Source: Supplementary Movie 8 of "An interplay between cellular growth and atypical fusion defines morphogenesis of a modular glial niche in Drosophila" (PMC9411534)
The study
The authors examine how cortex glia (CG), which form a membrane network around neural stem cells in the Drosophila larval CNS, grow and organise, and whether neighbouring glial territories exchange material.

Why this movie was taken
It is one of a set of fluorescence loss in photobleaching (FLIP) experiments on a live, dissected larval CNS. CoinFLP clones make CG express cytosolic GFP (green) or cytosolic mCherry (magenta); areas with both look whitish. The chosen GFP clone has a part with GFP only and a part overlapping with mCherry. GFP is bleached over and over with a 488 nm laser in a small box inside the GFP-only part; the box is not drawn in the two frames seen. Single panel, one confocal plane, 100 continuous acquisitions; the printed clock runs from 00:00 to 03:12 (apparently min:s, about 2 s per frame). Scale bar 5 µm. Exact larval age is not given for this movie.

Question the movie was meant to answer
When GFP is bleached at one spot, what happens to the green and magenta signals in the different areas of the clone and its neighbours?

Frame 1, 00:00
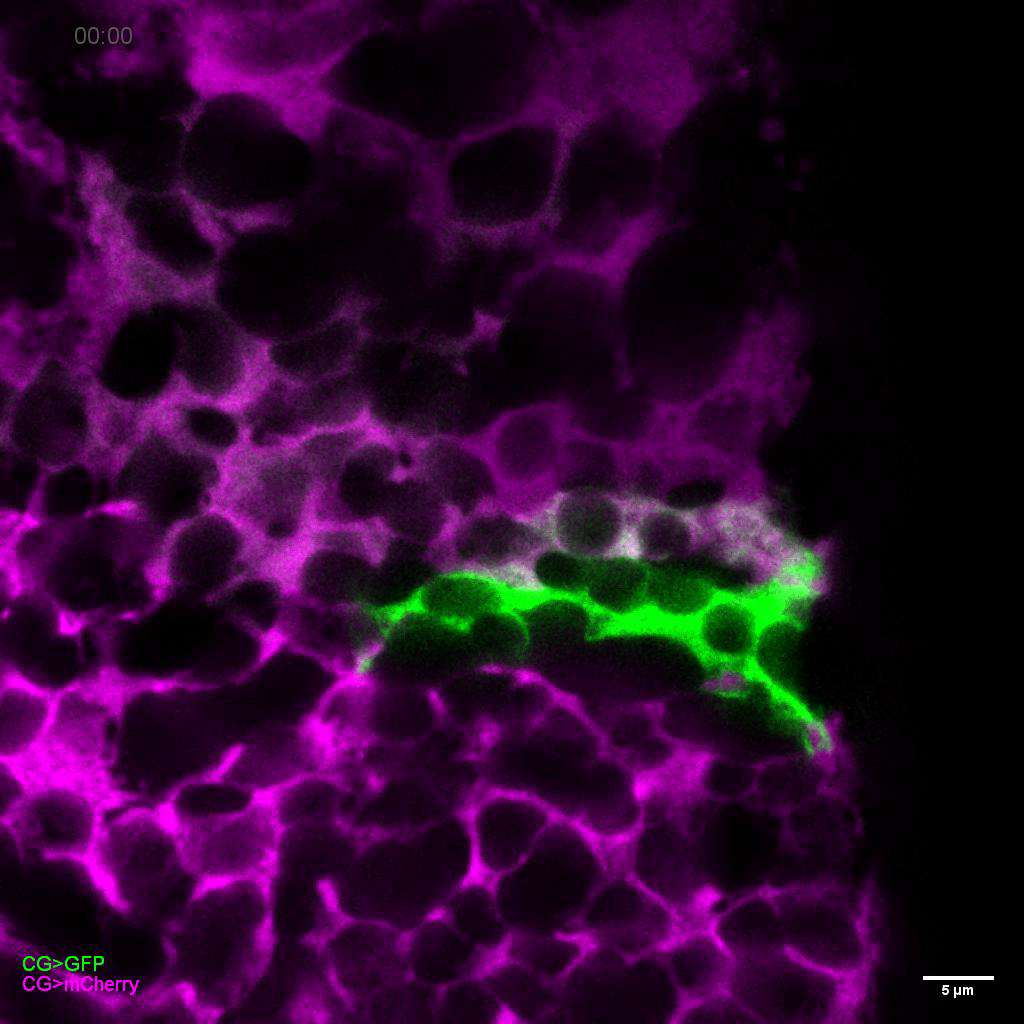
Cortex glia build a continuous meshwork of thin membrane-bound processes around neural stem cells and their neuronal progeny, housing and supporting them. Here the glial cytoplasm fills the gaps between rounded, mostly dark cell bodies, which are probably the wrapped neurons and stem cells. CoinFLP makes individual glia choose cytosolic GFP or mCherry, so a territory carrying both suggests that differently labelled glia have shared cytoplasm. Other work shows that some of these glia copy their DNA or divide nuclei without splitting, so they become polyploid or multinucleate (PMC13062304), and the present study proposes that they also fuse. Independent recombination of chromosome copies within one polyploid cell could also give double labelling.

At the start, a GFP-only strip runs inward from the CNS surface, threading between cell bodies, with strong GFP along its length and no obvious bleached gap. Along one flank lie glia containing both proteins. They form a GFP-rich band against the strip, then a deeper meshwork with similar mCherry but only about a third as much GFP relative to it. The change happens over roughly 3 µm, so the two are probably separate cytoplasms rather than one gradient. Across the other flank, glia carry mCherry with essentially no GFP, suggesting a barrier there.

Repeated 488 nm bleaching will turn the box into a sink for fluorescent GFP. Any compartment whose cytoplasm connects to it should dim as its GFP diffuses in; isolated compartments should stay bright. mCherry, which absorbs 488 nm light poorly, should largely persist. This frame alone shows where the proteins are, not whether they are moving between territories.

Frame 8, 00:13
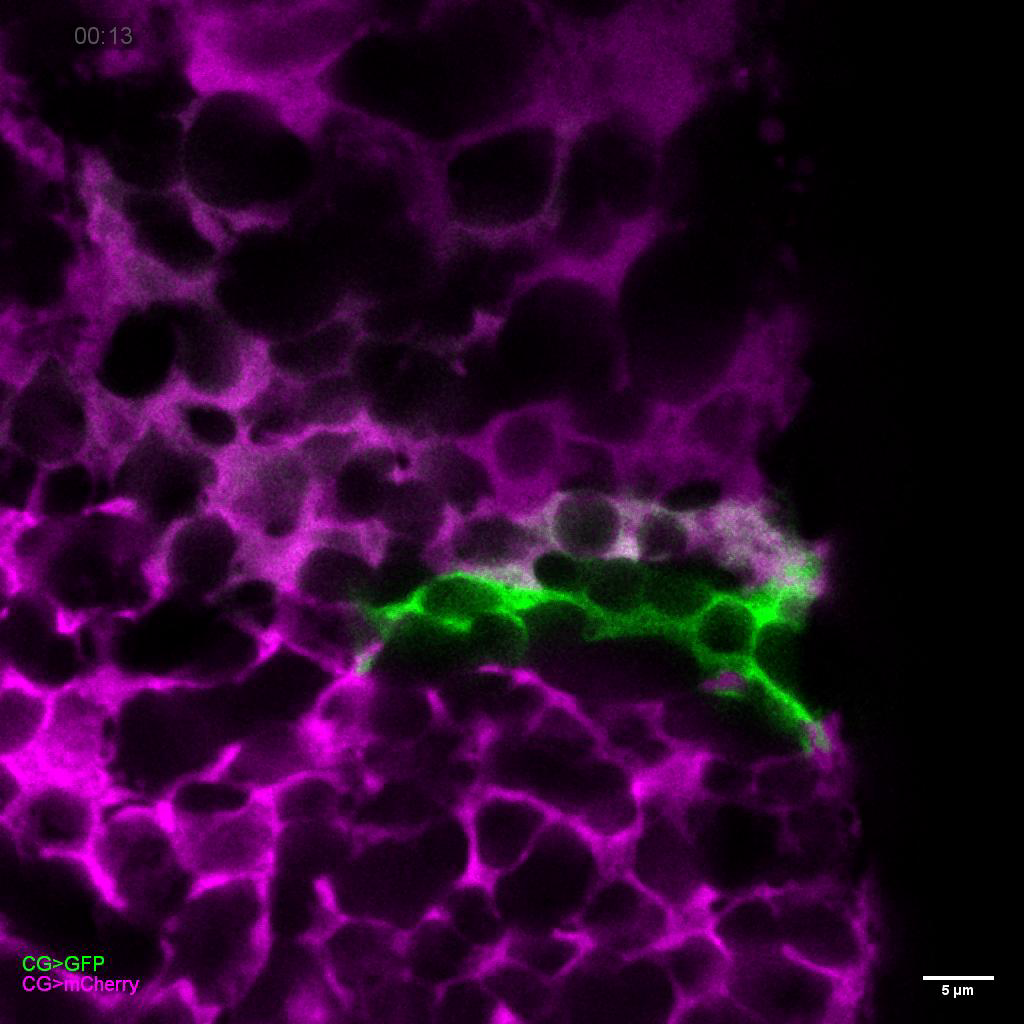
The GFP-only glia are losing fluorescent GFP fastest in the middle of their strip, where the bleaching box probably sits. This stretch drops sharply within the first 2 s, then fades more slowly. A sharp first loss fits direct bleaching, while the slower phase fits a balance between repeated bleaching and fresh GFP diffusing in from both sides.

The inner end, the surface end and the thin process along the lower flank stay brighter but are also weakening, so GFP forms a gradient toward the middle. That suggests continuous cytoplasm, with narrow passages between cell bodies probably slowing exchange. The faint GFP haze over cell bodies beside the dimmed stretch falls too, probably because it comes from thin glial sheets just out of plane.

The adjoining double-labelled glia keep most of their GFP, and mCherry hardly changes anywhere, arguing against general bleaching or focus loss. After 13 s, this could mean a barrier or simply a slow, narrow connection.

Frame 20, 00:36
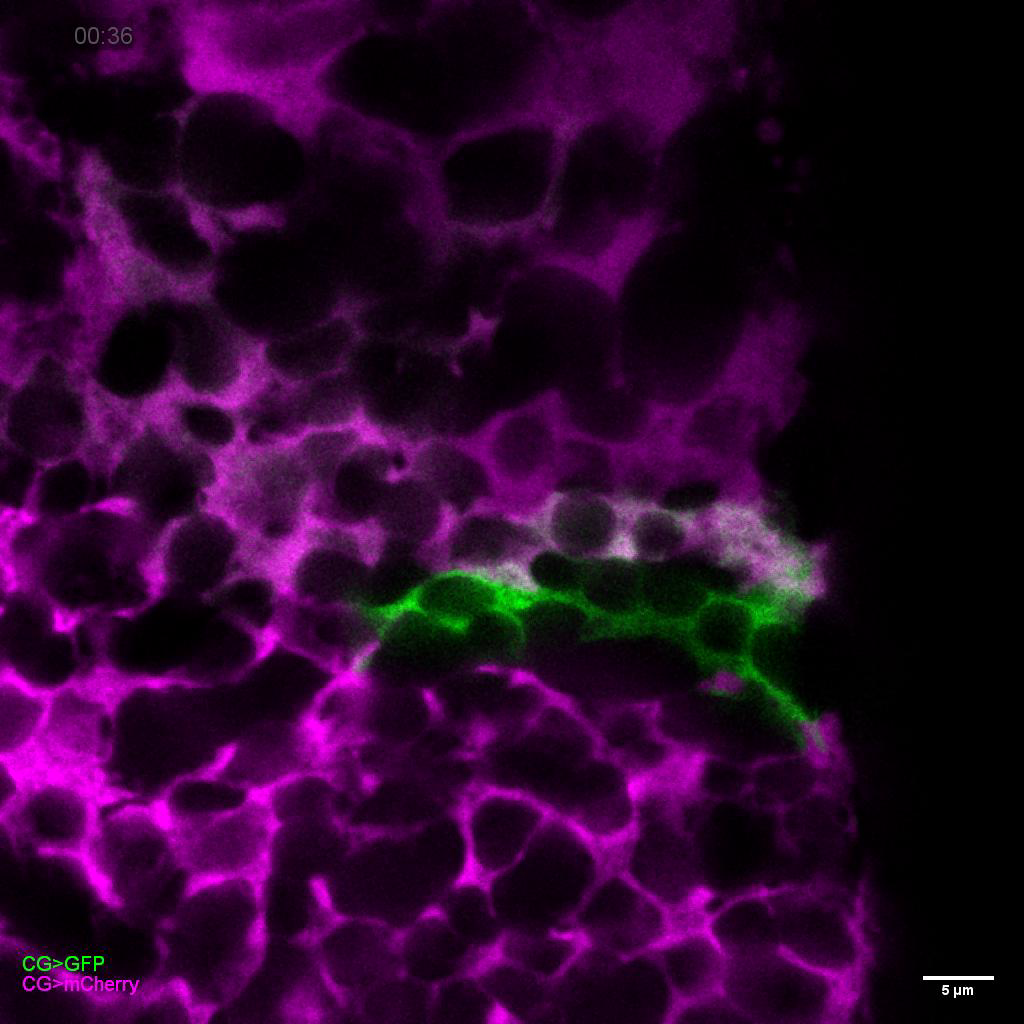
The GFP-only glia keep draining as one connected compartment, now losing GFP well away from the middle of the strip. The decline is gradual, as expected if GFP must diffuse to the bleaching site before it is destroyed. The surface end and the thin lower process have dimmed clearly, approaching the level of the middle, while the inner end fades less and is now the brightest part. The inner end probably holds a larger pool of GFP or empties through the narrow neck between cell bodies.

The neighbouring double-labelled glia still keep most of their GFP, even beside the depleted stretch. The far tip of the lower process, roughly 13 µm from the middle, has lost more than double-labelled glia only about 5 µm away, so distance alone does not explain their protection. This strengthens the case for a membrane barrier, although a very narrow connection or a large GFP reservoir could still hide slow exchange. mCherry remains stable throughout, so focus loss is unlikely.

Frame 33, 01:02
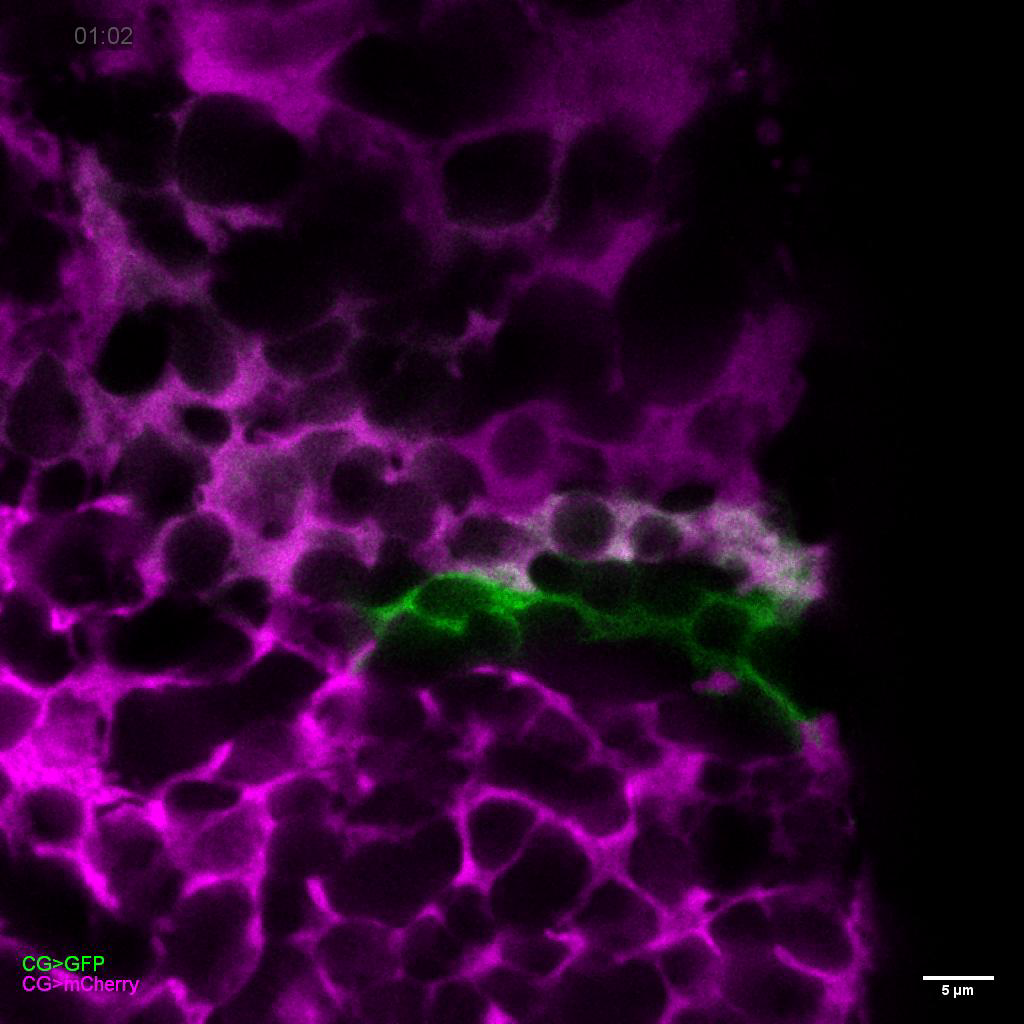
All parts of the GFP-only glia keep draining together: over these 26 s the surface end and the lower process lose about a third of their GFP, the middle about a quarter and the inner end about a fifth. Because the inner end holds most of what is left, its fifth is also a large amount of protein leaving, so that arm is open to the bleaching site. It is slower, though: the lower process, about 12 µm away, fell to half by roughly 00:33, while the nearer part of the inner arm, about 10 µm away, is still just above half. Distance does not explain that, so a narrow passage or a larger volume out of plane probably does.

Where the GFP-only strip meets the double-labelled glia at the CNS surface, the GFP-rich fringe has faded while the mixed signal beside it persists. At the tip of the lower process, GFP outlined an mCherry-filled process at the start; this GFP has now fallen to under a third, in step with the process itself, while the mCherry is unchanged. The overlap there is therefore probably GFP-only glia wrapping or overlying an mCherry glial process, not shared cytoplasm.

The double-labelled band has lost between a tenth and a third of its GFP, most at the edge touching the strip, and the deeper double-labelled meshwork almost none. Loss concentrated at the edge fits strip processes overlapping the band within the optical section, and favours a barrier, though very slow exchange remains possible.

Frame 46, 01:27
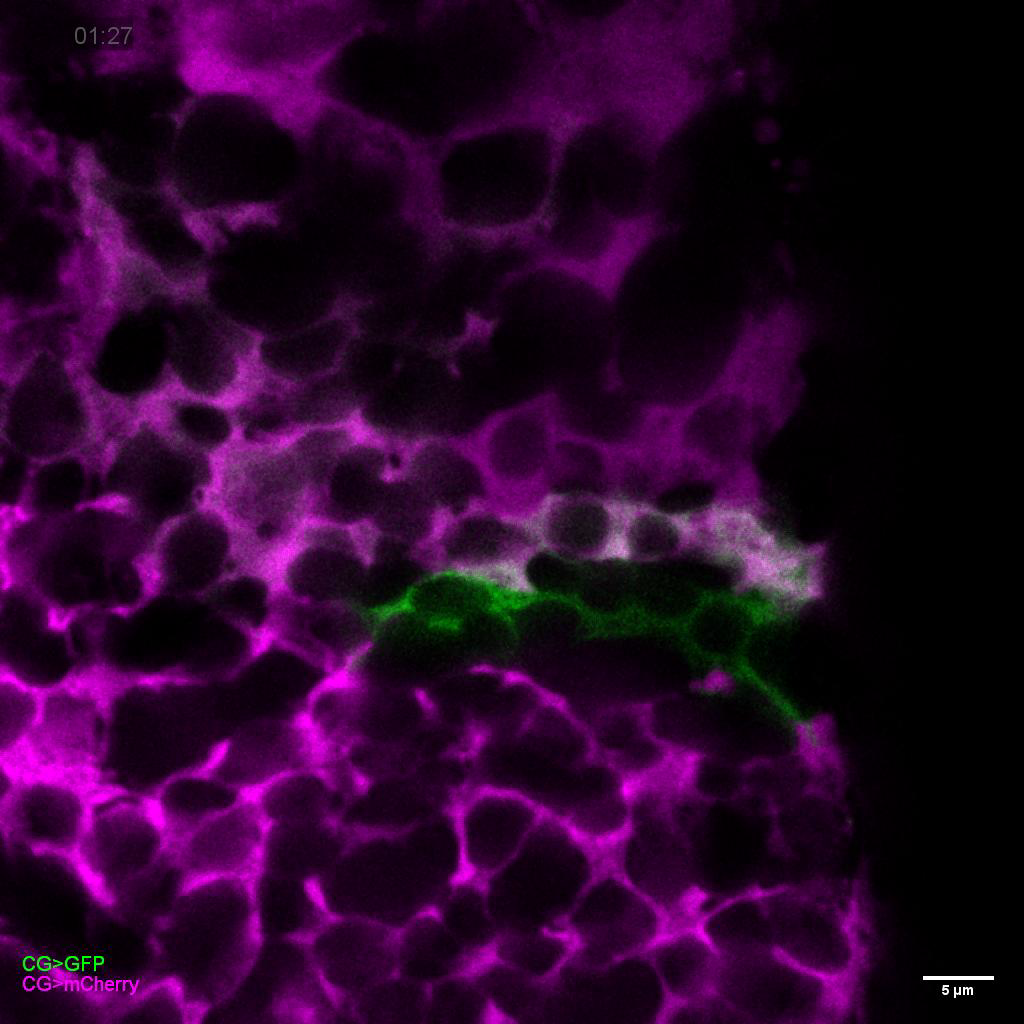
The GFP-only glia drain more slowly but along their whole length: over these 25 s the surface end loses a bit more than a quarter of its GFP, and the lower process, the middle and the inner end about a fifth each, with no new sharp drop. The inner end stays the brightest part, holding nearly three times the GFP of the middle, as it already did by 00:36. A gradient that keeps its proportions while everything fades is what a steady flow into one sink should give, with the pool in the inner arm slowly feeding the rest. The fine strand under its cell body changes shape, and small shifts in nearby mCherry outlines suggest slight tissue or focus drift, so local changes there are not reliable evidence of GFP loss.

The double-labelled band beside the strip now hardly changes relative to its own mCherry, although the strip it touches keeps emptying, and the deeper double-labelled meshwork is steady. mCherry persists on both flanks. After nearly a minute and a half, free exchange across that border looks unlikely; only a very slow leak, replenished from a large pool, would fit.

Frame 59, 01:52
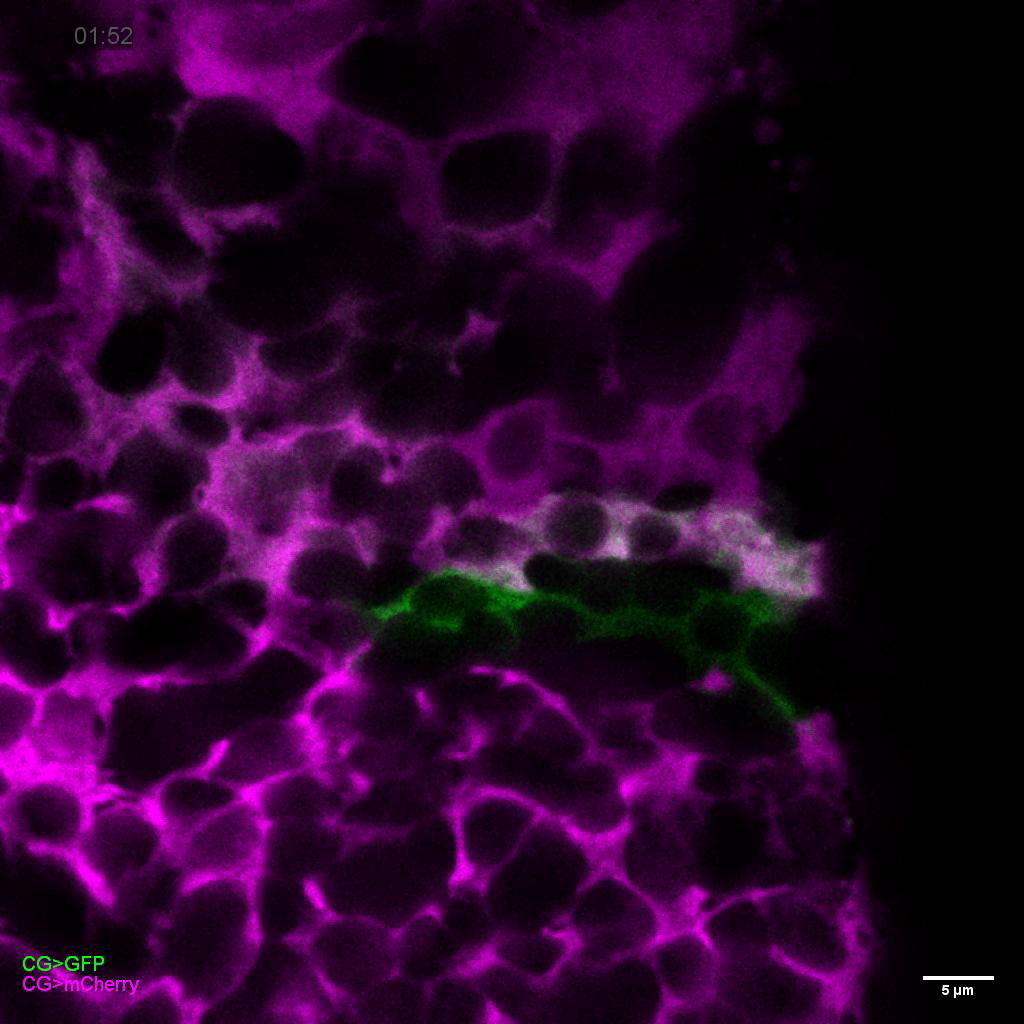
The whole GFP-only territory now empties at one shared pace: over these 25 s the inner end, the surface end and the lower process each lose about a fifth of their remaining GFP and the middle slightly less. The inner end has been draining since the early frames; having passed half its starting level only at about 01:20, against about 00:30 for the surface end and lower process, it is now clearly depleted, including around the cell body it wraps. It still holds nearly three times the GFP of the middle, so the gradient shrinks in height without flattening in proportion. A shared pace suggests that one slow step, probably release from the inner arm and from glial sheets out of plane, now limits the drainage. Some change in the fine strand beneath that cell body may still come from slight focus drift.

The double-labelled glia touching this inner end keep their pale mix of GFP and mCherry, losing only about a tenth of their GFP as it falls right beside them. The two compartments lie in contact but behave differently, which fits intact membranes between them better than distance from the bleaching site does. mCherry stays largely stable on both flanks. A leak too slow to see in under two minutes remains possible.

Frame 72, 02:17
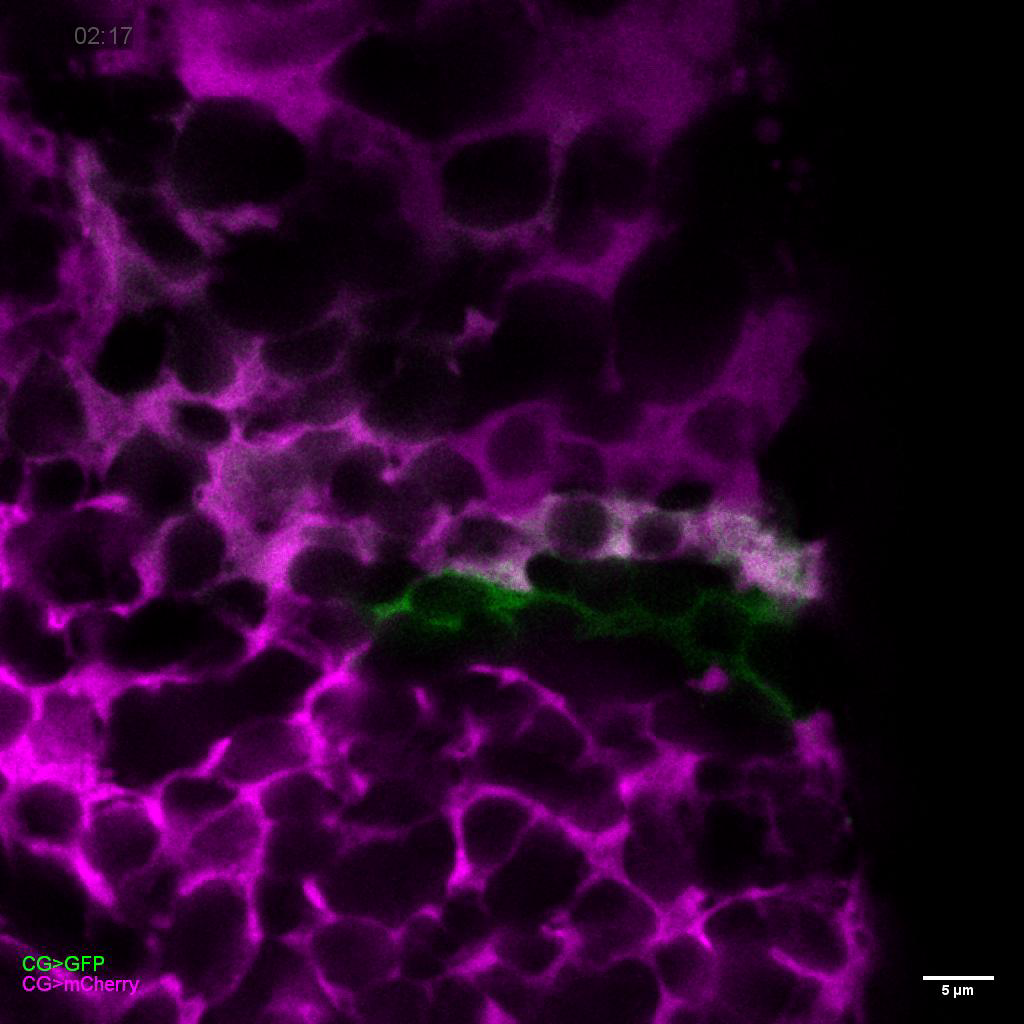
The GFP-only glia continue to lose a steady fraction of their GFP everywhere. Over these 25 s each part dims by roughly 15 to 20 percent, the inner end as fast as the middle, and that end remains the brightest by the same factor. The amount lost per second is small because little is left, not because exchange has stopped. An unchanged pattern fading at an even rate fits continued flow of the remaining pool through the narrow inner arm to the bleaching site.

The double-labelled glia keep their GFP both beside the surface end and deeper in the tissue, and mCherry persists on both flanks. Small changes in the deeper meshwork look like slight tissue or focus drift, not transfer of either protein.

The border therefore behaves as closed on this timescale. That does not rule out an earlier connection: if the double labelling arose by fusion, the GFP could have entered before a barrier formed, or come from a different GFP-labelled glial cell. This bleach cannot distinguish those histories from recombination within one polyploid cell.

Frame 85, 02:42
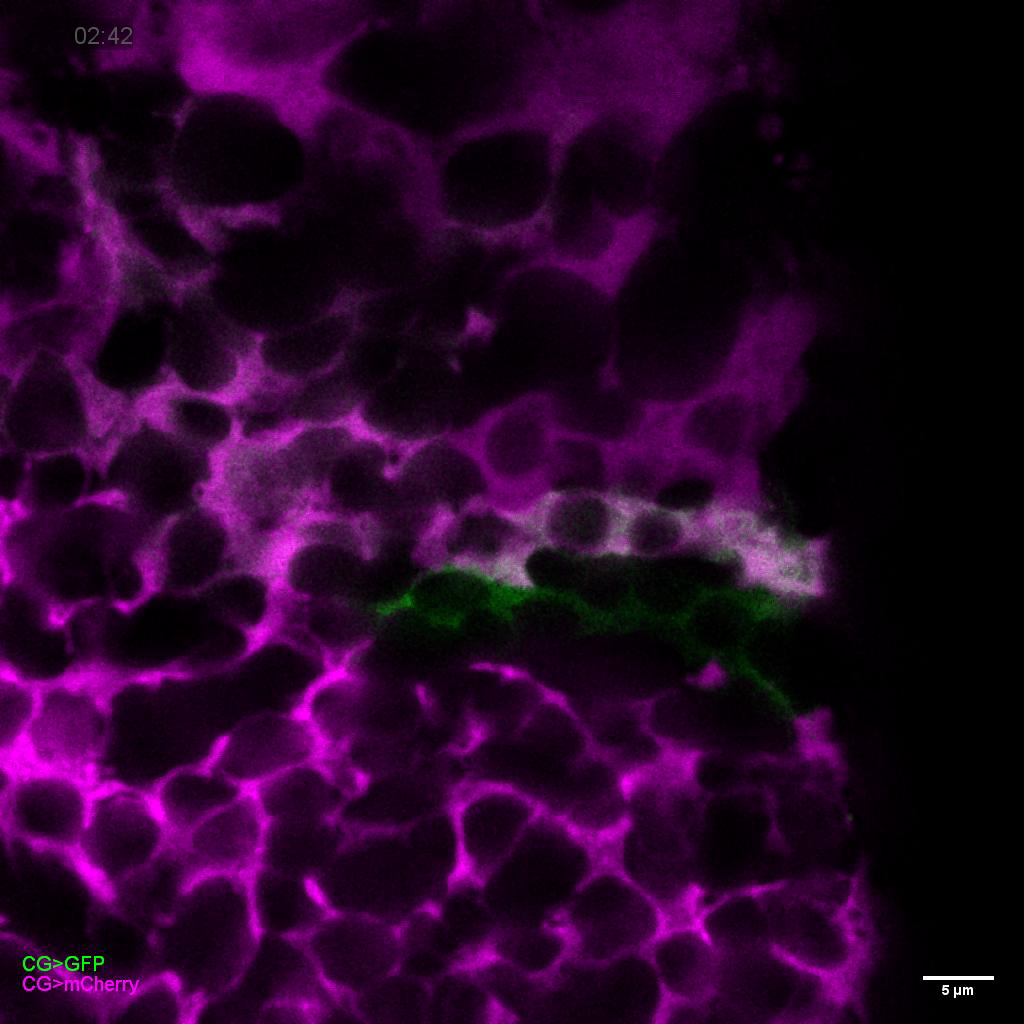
The GFP-only glia lose a further 15 percent or so of their remaining GFP over these 25 s, at nearly the same fractional rate in the middle, the surface end, the lower process and the still brightest inner end. In amount, most of what disappears comes from the inner end. New GFP is unlikely to be what sustains the faint signal, since making and maturing the protein generally takes longer than this. More probably, leftover GFP is still trickling in from the inner arm and from sheets above or below this plane.

The double-labelled glia stay pale with both proteins where they touch the strip and deeper in the tissue. They are scanned in every frame too, so their persistence also shows that imaging alone does not explain the strip's loss. The closed border applies to molecules the size of GFP, about 27 kDa: gap junctions, known in Drosophila surface glia (PMC4139190), would pass ions and small metabolites but not GFP, so smaller-scale coupling remains untested. mCherry is steady apart from slight drift in the meshwork.

